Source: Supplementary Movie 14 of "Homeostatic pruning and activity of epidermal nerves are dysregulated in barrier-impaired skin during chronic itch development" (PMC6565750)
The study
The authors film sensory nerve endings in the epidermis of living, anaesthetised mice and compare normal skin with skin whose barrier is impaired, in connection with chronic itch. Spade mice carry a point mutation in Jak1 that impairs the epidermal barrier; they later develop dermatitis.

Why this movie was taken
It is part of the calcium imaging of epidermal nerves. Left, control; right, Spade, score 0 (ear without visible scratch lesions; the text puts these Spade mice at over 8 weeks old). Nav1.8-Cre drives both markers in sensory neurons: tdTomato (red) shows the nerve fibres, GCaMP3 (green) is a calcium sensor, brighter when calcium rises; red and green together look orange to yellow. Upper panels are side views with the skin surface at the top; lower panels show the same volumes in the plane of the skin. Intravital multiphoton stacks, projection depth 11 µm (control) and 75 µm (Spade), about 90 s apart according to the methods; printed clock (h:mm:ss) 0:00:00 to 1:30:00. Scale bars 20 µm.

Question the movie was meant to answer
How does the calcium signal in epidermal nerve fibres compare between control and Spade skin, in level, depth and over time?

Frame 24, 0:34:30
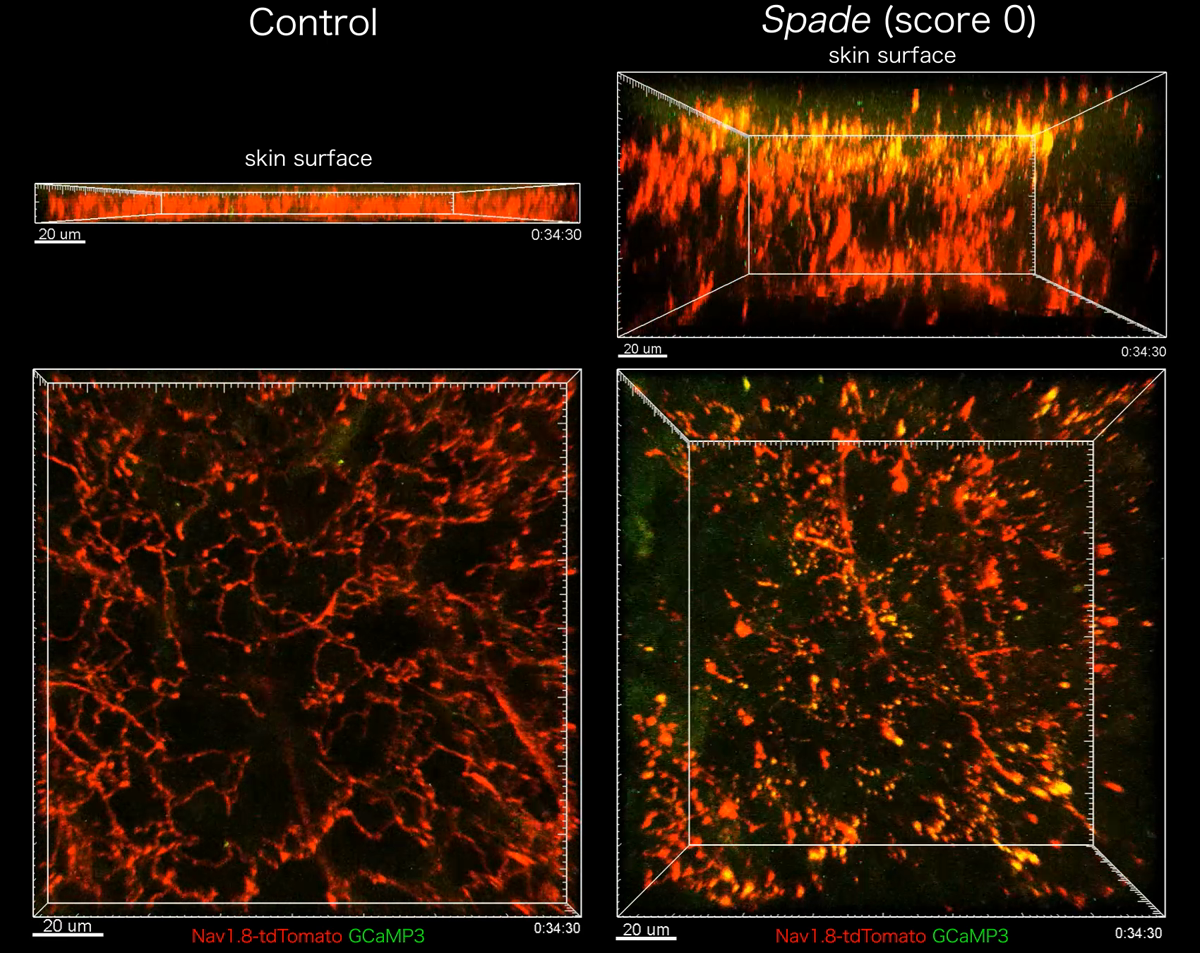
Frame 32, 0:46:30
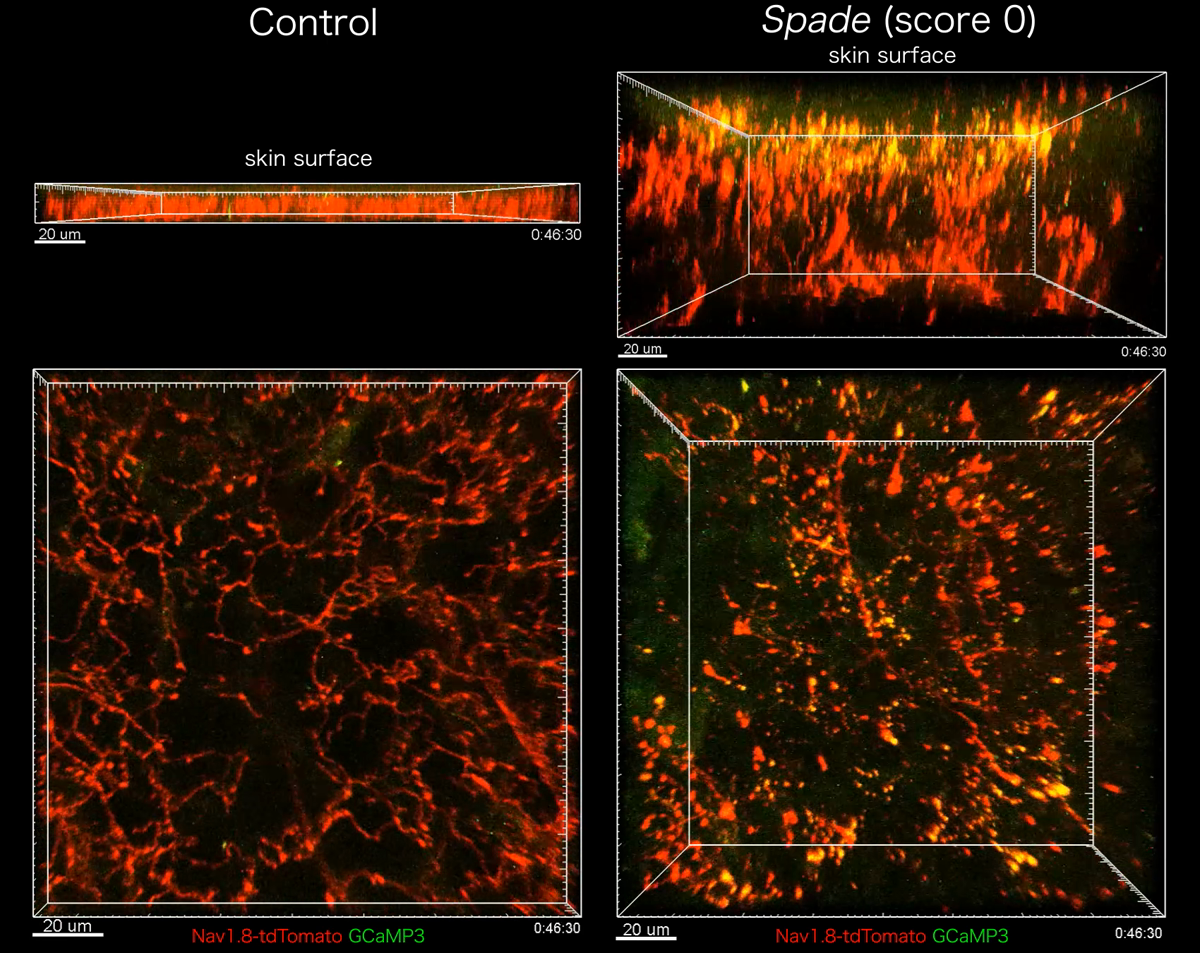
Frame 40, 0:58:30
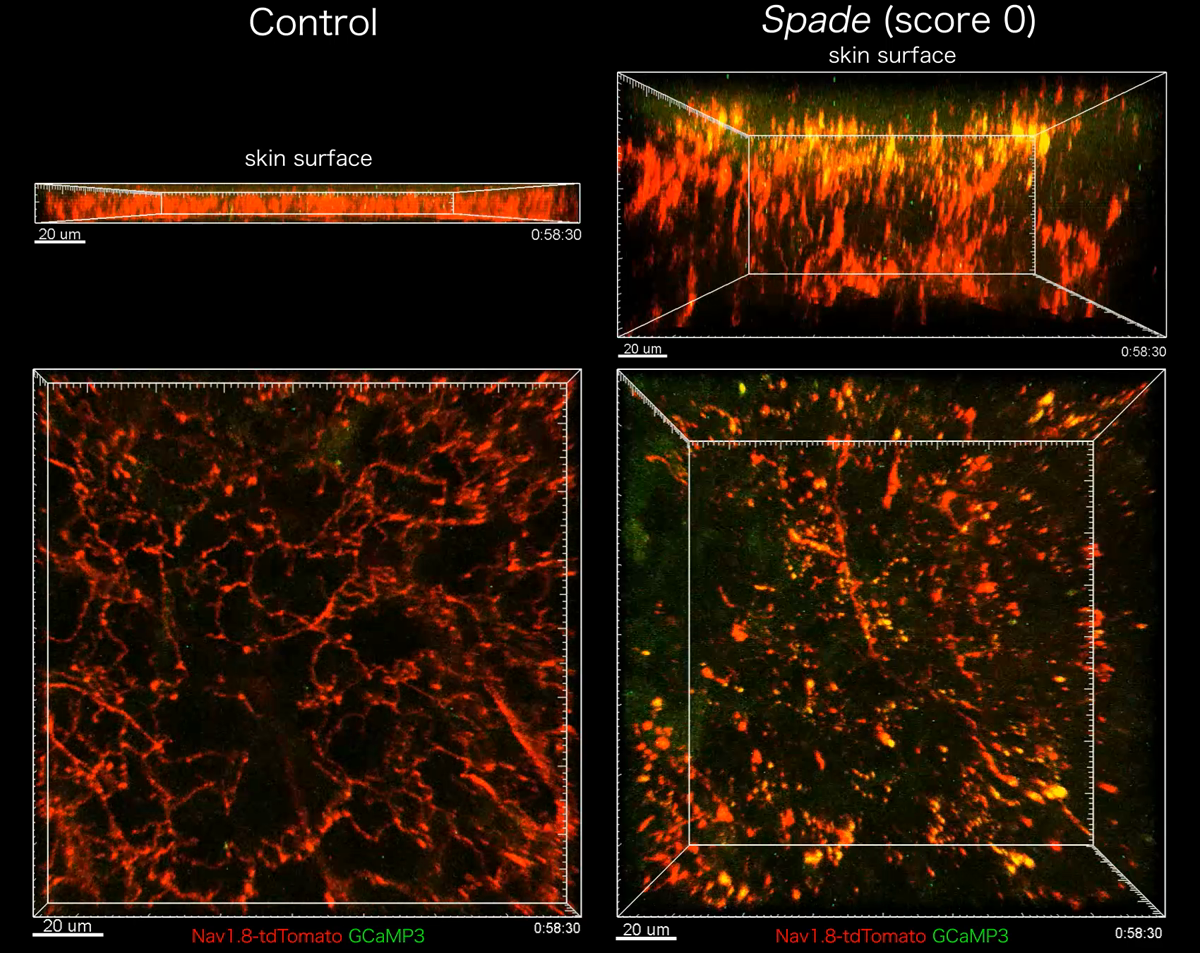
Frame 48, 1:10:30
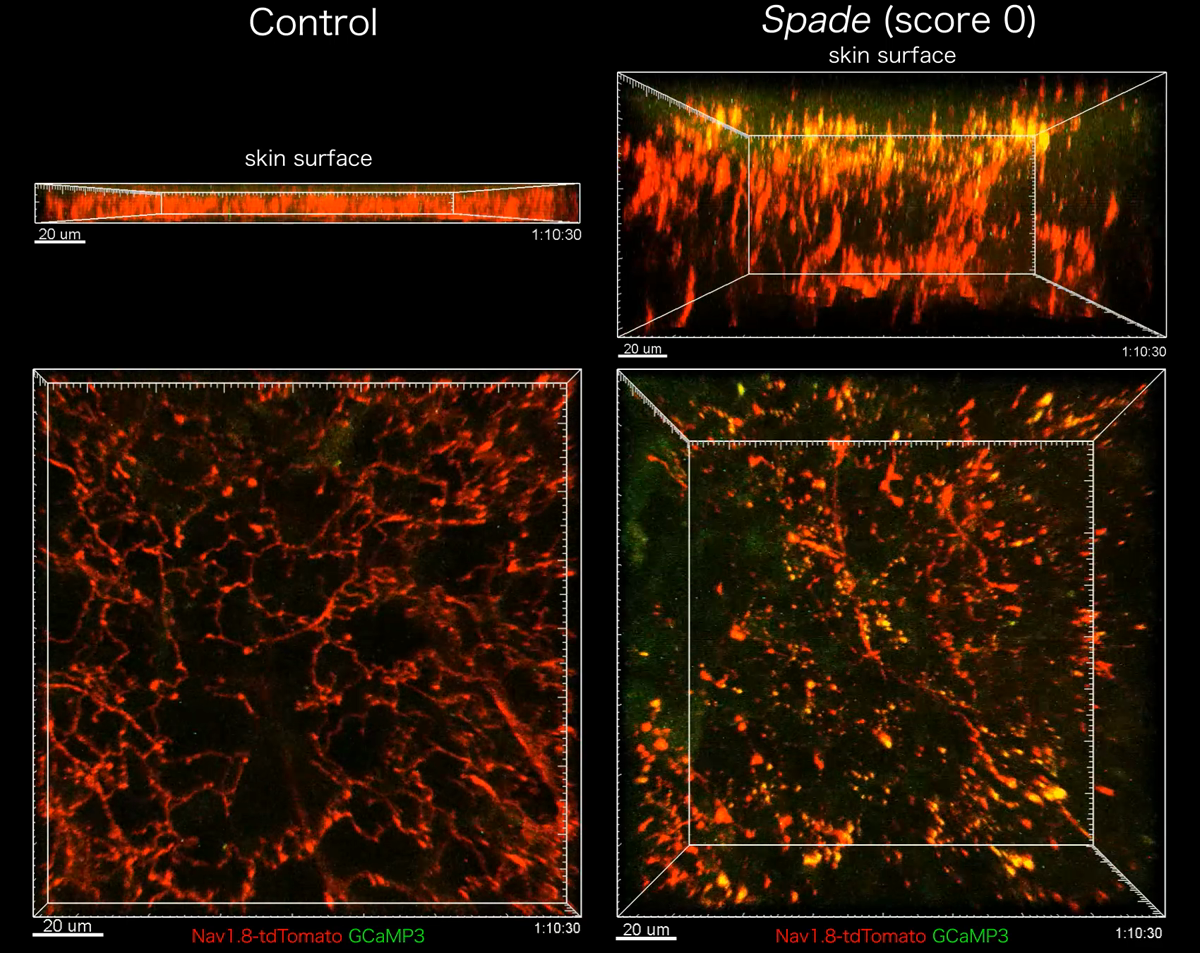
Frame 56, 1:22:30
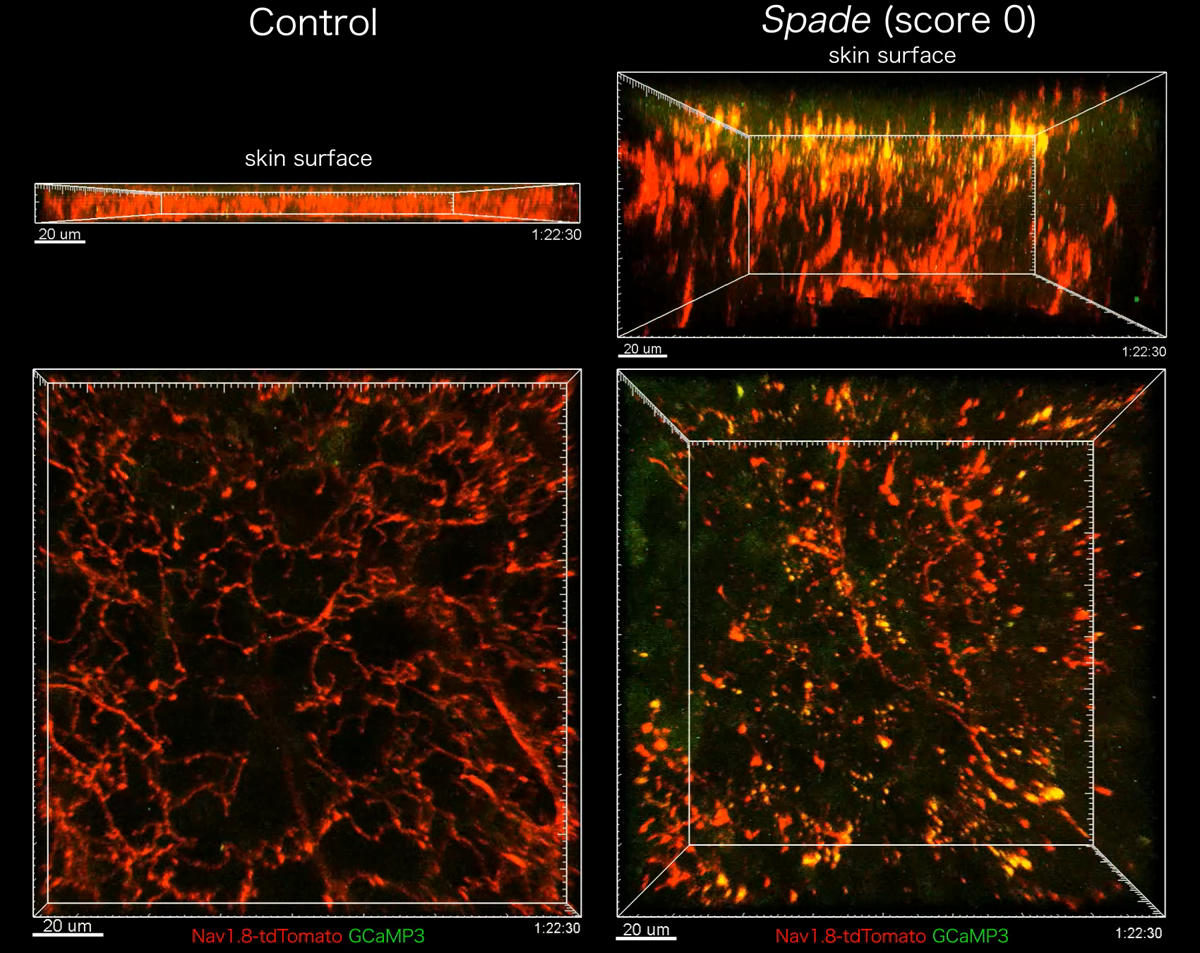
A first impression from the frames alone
Longer silence seems to precede a larger pulse, as in an oscillator that must refill. Seen, using the pulse times in the notes: from 0:34:30 pulses recur about every 3 to 7.5 min. The weaker ones (0:37:30, 0:49:30) follow gaps of about 3 min, stronger ones (0:42:00, 0:54:00) about 4.5 min, the larger 1:04:30 pulse about 6 min and the largest, at 1:12:00, about 7.5 min. Exceptions: the 0:34:30 rise follows a longer gap without being the largest, 0:58:30 is only moderate after 4.5 min, and the prolonged 1:15:00 to 1:18:00 rise follows only 3 min. Established: calcium stores that refill, or channels that recover from desensitisation, can make amplitude depend on the preceding interval. Inference: the ending may have its own slow calcium cycle instead of following random external hits. Pulses are few and 90 s sampling could alias a faster rhythm.

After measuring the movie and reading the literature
Calcium pulses real, but silence doesn't predict size
One nerve ending in barrier-impaired mouse skin does flash with calcium every few minutes, as the authors already show, but over the two-hour recording I found no reliable link between the size of a flash and how long the ending had been quiet before it.

First, the limits. This is one branch in one mouse, filmed every 90 seconds. The tests that would decide the mechanism, fast imaging and emptying calcium stores, cannot be run on these files.

A sensory ending in the epidermis of a barrier-impaired Spade mouse flashes with calcium. The first reader proposed that it behaves like an oscillator that must refill: longer silence, larger flash. The flashes are real; the rule is not supported.

Green-over-red at the tip rises by 24 to 63% at most listed times, while the parent fibre stays flat. Nine of ten clear flashes have faded by the next frame, and red does not change with them. One debris bead did exceed 15% in five frames shared with the tip, about what chance gives (p = 0.12), so the smallest rises are doubtful. Movie 15 is a longer close-up of the same branch, not a repeat.

Over the whole two hours, rank correlation between gap and size is -0.10 to 0.07 at five thresholds. Across 24 analysis settings it ranges from -0.36 to 0.37 and none reaches p < 0.05. The three longest silences precede moderate or small flashes. In the reader's window the correlation is 0.65 at the lowest threshold and weaker at stricter ones. The reader's own list gives 0.34, or 0.78 if the late plateau is dropped, or -0.14 if a flash that belongs mainly to a mid-branch sprout is removed. Flash size also grew through the window.

Some results lean the other way: the window correlation itself, a flat-baseline value of 0.37 (p = 0.07), a mid-branch relation at two of five thresholds, and a tendency at the highest threshold for long gaps to be followed by short ones, which refilling predicts. Simulation shows that a refilling ending with slow flashes would rarely look this uncorrelated (1-7% of runs), but one with one-minute flashes would do so about a third of the time. My negative is therefore weak for the fast flashes actually seen. Cause remains untested.

The authors already know these flashes: Fig. 6b marks this branch at 58.5, 64.5 and 72 minutes and Movie 15 is titled as an oscillation. Fig. 7 and Supplementary Figs 5 and 6 give levels and counts, not timing. The nearest mechanism paper opened, PMC10754692, models store refilling in other cells. What is left is small: at the 15% level the tip rose alone in 10 frames, mid-branch alone in 10 and both in 9.

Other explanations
1) Refill/recovery oscillator: for, the window result and the anticorrelated gaps; against, whole-record rho about 0, no period above shuffling, long silences without large pulses. About 10-15%.
2) Random external triggers or random channel opening: compatible with the irregular gaps, not tested. The paper's TRPA1 inhibitor result concerns ratio levels and sustained rises (Fig. 7c,d), not these pulses. This is a possible cause under the preferred account rather than a separate timing claim.
3) Aliased faster firing: 9 of 10 clear pulses are single-frame, so it cannot be excluded and would also blur any size rule.
4) Imaging artefact: drift is present and red is clipped (34% of tip samples), but red does not change at pulses, green-only traces agree and most controls are flat; debris B shares 5 frames (p 0.12). Under 5% for the large pulses, higher for rises under about 0.2.
5) Two sites in one branch: at >0.15, 10 frames tip only, 10 mid only, 9 both (more overlap than chance, p 0.01). So the sites are partly coupled; some of the single-site frames are near noise.

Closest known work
PMC6565750 (opened): same branch and same pulses, called oscillation; no timing or size analysis found. PMC10754692 (opened, passages): spike model with store depletion and slow refill, fitted to HEK cells; long gaps refill the store and successive gaps become anticorrelated, often weakly. Same proposed mechanism, different cells; concerns intervals more than spike size. PMC11017743 (not opened): spontaneous transients in vivo in dorsal root ganglion. PMC8425970 (not opened): calcium channels in nociceptor endings in skin. Six searches (25-28, 32, 33) gave no title or abstract on pulse size versus interval in epidermal endings. Left as new: only a weak negative result, and the tip versus mid-branch pulse count in one branch.

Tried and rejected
Fixed ROIs mixed moving structures; replaced by registered, red-masked boxes (18, 19). Mid-branch relation: 2 of 5 thresholds positive (0.59), others 0.25-0.34, second ROI 0.06 (20, 29): not robust. Panel-wide scan: 14 Spade sites rho -0.86 to 0.97, 14 control sites -0.64 to 0.56; many driven by red loss or motion, so neither support nor refutation (29). Amplitude versus next gap: no consistent sign (20). Spectrum and autocorrelation: no spectral peak above shuffling (23). Serial gaps: mixed at low thresholds (-0.24 to 0.33), negative at the highest, untested (34).

